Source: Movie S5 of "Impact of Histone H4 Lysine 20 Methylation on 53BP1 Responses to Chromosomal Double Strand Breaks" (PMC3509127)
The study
The authors use a focused multi-photon laser (780 nm) to damage DNA in a tiny volume of the nucleus of living mouse embryonic fibroblasts, film a fluorescent 53BP1 reporter, and test how enzymes that methylate histone H4 at lysine 20 (H4K20) affect its behaviour.

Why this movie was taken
It shows one cell from the PR-Set7 experiment. The fibroblasts lack Suv4-20h1 and Suv4-20h2, which convert H4K20me1 to higher methylation states, and are transduced with a retrovirus expressing the H4K20 monomethylase PR-Set7, used to interfere with the endogenous enzyme. The single greyscale channel is mCherry-F53BP1, a 53BP1 fragment containing its chromatin-localization domains, imaged by epifluorescence. Images are taken before damage, then the laser is applied for 5 s and the cell is followed for 30 min. The printed clock (min:sec) runs from -01:00 to 30:00, about 30 s per frame. The laser target is not marked in the frames supplied. Scale bar 10 µm.

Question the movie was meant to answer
Does the distribution of mCherry-F53BP1 in the nucleus change after laser damage in this cell, and if so where and when?

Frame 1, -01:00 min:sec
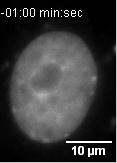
The mCherry-F53BP1 reporter marks the nucleus of a living mouse fibroblast and reports where 53BP1's chromatin-binding region resides. In other work, a double-strand break activates ATM, which phosphorylates H2AX; MDC1, RNF8 and RNF168 then build ubiquitin marks on the flanking chromatin. 53BP1 gathers there within minutes, its tandem Tudor domain gripping methylated H4K20, chiefly H4K20me2 but also me1, while a neighbouring motif reads ubiquitinated H2A. This cell lacks Suv4-20h1/h2, so it should depend largely on H4K20me1, and the PR-Set7 construct is meant to disturb the enzyme that makes that mark. The laser will test whether enough binding sites remain for the reporter to concentrate at breaks.

One minute before damage, most of the reporter is spread through the nucleoplasm, probably exchanging rapidly between free and weakly bound states. It is depleted from a large nucleolus, about 6 µm long and 4 µm wide, and modestly enriched in a patch along one nucleolar border and two small spots, one faint, on the opposite border, possibly dense chromatin. A few small spots near the nuclear edge could be spontaneous damage foci or local chromatin accumulations; one marker cannot separate these. All predate the laser, so only new or growing accumulations afterward would indicate recruitment. The smooth oval outline gives no sign of mitosis or nuclear fragmentation.

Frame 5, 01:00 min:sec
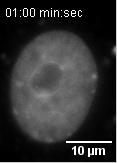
One minute after the clock's zero, the nucleus shows no convincing new accumulation of mCherry-F53BP1. This is early for a reader that must wait for H2AX phosphorylation and RNF8/RNF168 ubiquitination, which in other cells take a minute to several minutes, so it doesn't yet imply that methylated H4K20 is limiting.

At 00:00 the laser has bleached reporter in the nucleoplasm about 4 µm from the nucleolar border, on the side of the perinucleolar patch. Signal at the centre falls to about two-thirds of its earlier level, and the loss grades outward over several micrometres. By 00:30 the area has largely filled and by 01:00 it matches the rest of the nucleus. Sibling cells in this study whose target is outlined darken inside the outline at this same time, so this is very probably the target. The whole nucleus, nucleolus included, also loses about 13–15% in that one step and then hardly changes. Bleached molecules leaving the target and mixing through a mostly mobile pool would explain both the refilling and the nucleus-wide loss.

The perinucleolar patch and the edge spots persist without clear growth, consistent with pre-existing accumulations. Faint specks between the target and the nearby end of the nucleus at 01:00 are too weak to call recruitment.

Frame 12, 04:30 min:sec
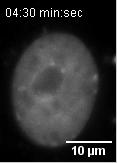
By four and a half minutes mCherry-F53BP1 still forms no clear new focus at the probable target. The bleach there has fully filled in: the target is as bright relative to the rest of the nucleus as before the laser, and a small dim hollow next to it was already present. The faint specks on the far side of the target have blurred into a diffuse haze rather than growing. In sibling cells without the PR-Set7 construct, including one lacking Suv4-20h1/h2, a bright focus stands in the target by now. Loss of the Suv4-20h enzymes alone is therefore a poor explanation for its absence here. Interference with H4K20 monomethylation by the construct becomes more attractive, but a sibling carrying the same construct is only beginning to show its focus, so delay and too few breaks both remain possible.

A small spot on the nucleolar border opposite the perinucleolar patch brightens from about 03:00 to 04:30. It was faintly present before the laser and lies about 10 µm from the target, so reporter loading at the laser's breaks is unlikely. The nucleus has drifted and probably tilted or shifted focus: the perinucleolar patch has softened, and spots at the nuclear edge nearest the target have faded.

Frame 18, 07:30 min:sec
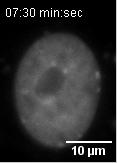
By seven and a half minutes mCherry-F53BP1 still hasn't built a growing focus, and most of it remains spread through the nucleoplasm. The probable target holds the same share of reporter as before the laser, so any breaks there are not retaining a detectable excess. A speck about 1.5 µm from the target centre sharpens at 06:30–07:00, then blurs again by 07:30. It is close enough to matter, but it was faintly present before damage and its gain is too brief and small to count as recruitment. The spot on the nucleolar border opposite the perinucleolar patch persists with little growth, most likely a stable chromatin site that has come into better focus. The edge spots and perinucleolar patch also endure.

A sibling cell carrying the same PR-Set7 construct has a distinct focus in its target by 06:30, after a slow start, and cells without the construct fill theirs sooner. Slow signalling is therefore a weaker explanation, though not excluded. Scarce bindable H4K20 methylation caused by PR-Set7 interference fits better, but without a γH2AX signal too little damage remains possible.

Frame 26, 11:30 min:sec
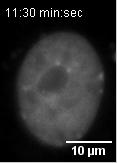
MCherry-F53BP1 still builds no new focus by eleven and a half minutes, and most of it stays dispersed in the nucleoplasm. The probable target remains patchy but keeps its pre-laser share of the reporter, with no compact accumulation that would mark reporter held at breaks.

Two small spots now stand out on the nucleolar border opposite the perinucleolar patch. They look tighter at 11:30, yet they sharpen and blur along the way without steadily enlarging. Both were already there before the laser and lie 8–10 µm from the target, so they are unlikely to be the laser's breaks. Meanwhile the perinucleolar patch, clear at 08:00, turns diffuse from about 09:00, while the nucleolar profile keeps much the same shape. A small tilt or focus change explains these opposite trends better than reporter moving from one site to another. The edge spots also persist without growth.

Sibling cells, even those lacking Suv4-20h1/h2, hold a bright focus at this time, so missing Suv4-20h activity alone should not prevent one. The continuing absence fits PR-Set7 interference leaving too few usable H4K20 methyl marks for stable 53BP1 binding, but this cell alone cannot separate that from insufficient damage.

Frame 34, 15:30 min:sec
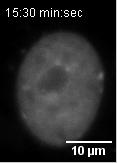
MCherry-F53BP1 still shows no lasting accumulation at fifteen and a half minutes, and the nucleus remains in much the same dispersed state. The two spots on the nucleolar border have softened rather than grown, which weakens the idea that they are damage sites steadily loading reporter. A diffuse patch beside one of them brightens around 13:00–14:00 and has faded again by 15:30. Such a brief gain fits chromatin passing through focus better than 53BP1 becoming anchored at breaks, although short-lived weak binding cannot be excluded.

The candidate target beside and below the nucleolus remains only mottled, without a focus. The larger edge spot persists, while its smaller neighbour fades in and out, again more like focus change than dissolution. If breaks were made here, the available H4K20 methylation and ubiquitin marks are not retaining a detectable excess of reporter; the continued absence makes a mere delay less likely, but does not show which step is missing.

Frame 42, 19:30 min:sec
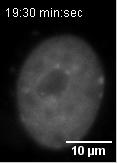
MCherry-F53BP1 remains dispersed through the nucleoplasm and still builds no growing focus by nineteen and a half minutes. The diffuse patch beside one of the nucleolar-border spots, which had faded at 15:30, reappears by 17:00–17:30, weakens at 18:00 and is visible again at 19:30. Because it returns to the same place relative to the nucleolus, about 10 µm from the probable target, it is probably a lasting chromatin region that moves in and out of focus, rather than the brief binding episode I had left open.

The target itself reads about 3–6% brighter relative to the nucleus at 16:00–19:00 than before the laser, and is almost back by 19:30. This slight gain is spread over that whole end of the nucleus instead of being confined to the target, as tilt would produce, so it is not good evidence of reporter loading. The two border spots also alternate in sharpness without net growth, and both edge spots persist. The reporter evidently still enriches modestly at some sites, so what seems to be missing is new, stable retention after the laser. Scarce H4K20 methylation through PR-Set7 interference could explain this, as could too little damage.

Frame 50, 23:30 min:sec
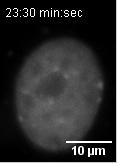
MCherry-F53BP1 still builds no convincing laser-induced focus by twenty-three and a half minutes. In cells with intact H4K20 methylation, 53BP1 foci are usually well established by now, so a merely slow signalling cascade has become an unlikely explanation.

The gain best placed to matter is a small accumulation about 1.5 µm from the centre of the probable target. It becomes compact from about 21:30 and at 23:30 stands roughly 18–20% of the nuclear level above its surroundings, compared with 11–13% before the laser. A little reporter could be binding there, but the site existed before damage, and spots 8–10 µm away have shown swings just as large. In sibling cells the target grows to around two to three times the nuclear level. A spot at the nuclear edge across from the two long-standing edge spots is also clearer at 23:30 than at 19:30, but it is no stronger than it was soon after the laser and is about 9 µm from the target, while a neighbouring spot further along the same side fades after 21:30. The perinucleolar patch tightens at 23:30. These uncoordinated changes suggest fixed chromatin sites shifting through focus, though the site near the target must be followed.

The lack of strong retention fits scarce usable H4K20 methylation, but insufficient damage remains possible.

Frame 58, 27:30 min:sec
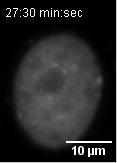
MCherry-F53BP1 still stays dispersed and establishes no lasting new focus by twenty-seven and a half minutes. The small accumulation about 1.5 µm from the centre of the probable target is at its clearest around 24:00–26:00, about 20% of the nuclear level above its surroundings, then eases slightly by 27:30. It has stopped gaining, so it does not behave like chromatin steadily loading reporter around breaks, although weak binding there cannot be excluded. The nuclear-edge spot across from the long-standing pair rises and falls around its pre-laser strength and is faint again at 27:30, as expected of an older chromatin site moving through focus.

Of the two nucleolar-border spots, one almost disappears around 25:30–26:00 and returns by 27:30, while its neighbour and the diffuse patch beside it remain visible. From about 24:30 the nucleolus shows a shorter, rounder profile, the perinucleolar patch spreads again, and the smaller of the two long-standing edge spots fades. Such simultaneous changes across the nucleus point to tilt or focus; reporter exchange could contribute.

If breaks formed, reporter retention at the target is at or below what this view can detect. Scarce usable H4K20 methylation through PR-Set7 interference could explain this, but so could too little damage.

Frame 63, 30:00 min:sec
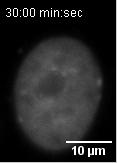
MCherry-F53BP1 ends the 30 minutes much as it began, dispersed through the nucleoplasm and excluded from the nucleolus, with no lasting new focus. The last minutes bring only more reversible change. The small accumulation near the probable target softens further and by 30:00 is little above its pre-laser contrast, so it fails the test of growth. The diffuse patch near the nucleolar-border spots nearly vanishes at 28:00, is clear again at 29:00 and has spread by 30:00. The edge spot opposite the long-standing pair sharpens at 29:00, then softens. The nucleolar profile lengthens at 28:30–29:00 and rounds again, so tilt or focus still explains these shifts better than reporter binding and release.

The movie's answer for this cell is therefore no detectable lasting redistribution after damage, apart from the bleaching at 00:00, which very probably marks the target and filled within a minute. Losing H4K20 methylation that the Tudor domain can grip would explain this. Absent Suv4-20h enzymes alone would not, because a sibling cell lacking them builds a bright focus; PR-Set7 interference on top could. Confirming it would require γH2AX or MDC1 at the target, to show that breaks formed and upstream signalling worked, and many cells with and without the construct.

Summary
53BP1 normally gathers on chromatin around double-strand breaks. It needs methylated H4K20 and ubiquitinated H2A, the latter built after ATM, MDC1, RNF8 and RNF168 act. This fibroblast lacks Suv4-20h1/h2 and carries the PR-Set7 construct, so bindable methylation should be scarce.

At -01:00 mCherry-F53BP1 filled the nucleoplasm, was depleted from the nucleolus, and was modestly enriched at the nucleolar border and in small edge spots. At 00:00 a region about 4 µm from the nucleolar border was bleached to about two-thirds of its earlier level, and the whole nucleus lost about 13–15% in the same step. The region filled within a minute, as a mostly mobile reporter would. From 01:00 to 30:00 no strong focus appeared. A site about 1.5 µm from the bleach centre, already faint before the laser, became slightly more distinct, clearest around 24:00–26:00, then softened. Spots 8–10 µm away swung as much, most likely through tilt or focus. After the initial step the nucleus dimmed slowly, by about another quarter, probably from imaging, while staying oval and intact.

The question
The distribution of mCherry-F53BP1 shows no lasting change after the laser in this cell. Its probable target, recognised by the bleaching at 00:00, stays within a few per cent of its pre-laser share of reporter, and the same main enriched sites remain at 04:30, 15:30, 23:30 and 30:00. Sibling cells in this study darken inside an outlined target at the same time and then fill it: a control cell and a Suv4-20h1/h2-null cell within about three minutes, and another PR-Set7-expressing cell more slowly, each reaching around two to three times the nuclear level or more.

The movie therefore answers the distribution question clearly for strong recruitment. Weak or out-of-plane binding could still be hidden by focus shifts and dimming. It does not establish why recruitment is absent. Suv4-20h loss alone is insufficient, given the null sibling; a review likewise reports only minor 53BP1 defects in Suv4-20h-null fibroblasts but notes conflicting studies, and ties 53BP1 recruitment to the catalytic activity of PR-Set7 (PMC8897848). Interference with PR-Set7 fits, but too few breaks or failed upstream signalling would look the same without γH2AX, and cells with the construct differ.

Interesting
First, the larger edge spot persists from -01:00 to 30:00. It could be a 53BP1 nuclear body on older damage, which would imply that some binding remains, or a reporter aggregate. Confidence is high that it persists, low on identity. γH2AX and cyclin A staining, plus a Tudor-dead reporter, would test this.

Second, the weak site near the target could be residual reporter binding or a chromatin region passing through focus. Confidence is moderate that its contrast rose and then fell, low that the laser caused it. Confocal stacks with γH2AX, in irradiated and mock-irradiated cells, would decide; FRAP and H4K20me1 staining would do the same for the recurring perinucleolar patches, which may be pericentric heterochromatin.

Third, the nucleolus looks elongated for most of the movie and rounder from about 24:30, with one brief return. Tilt is likeliest, but damage can silence ribosomal transcription and reshape nucleoli. Confidence in a real response is low. A nucleolar marker and nascent-RNA labelling would decide.

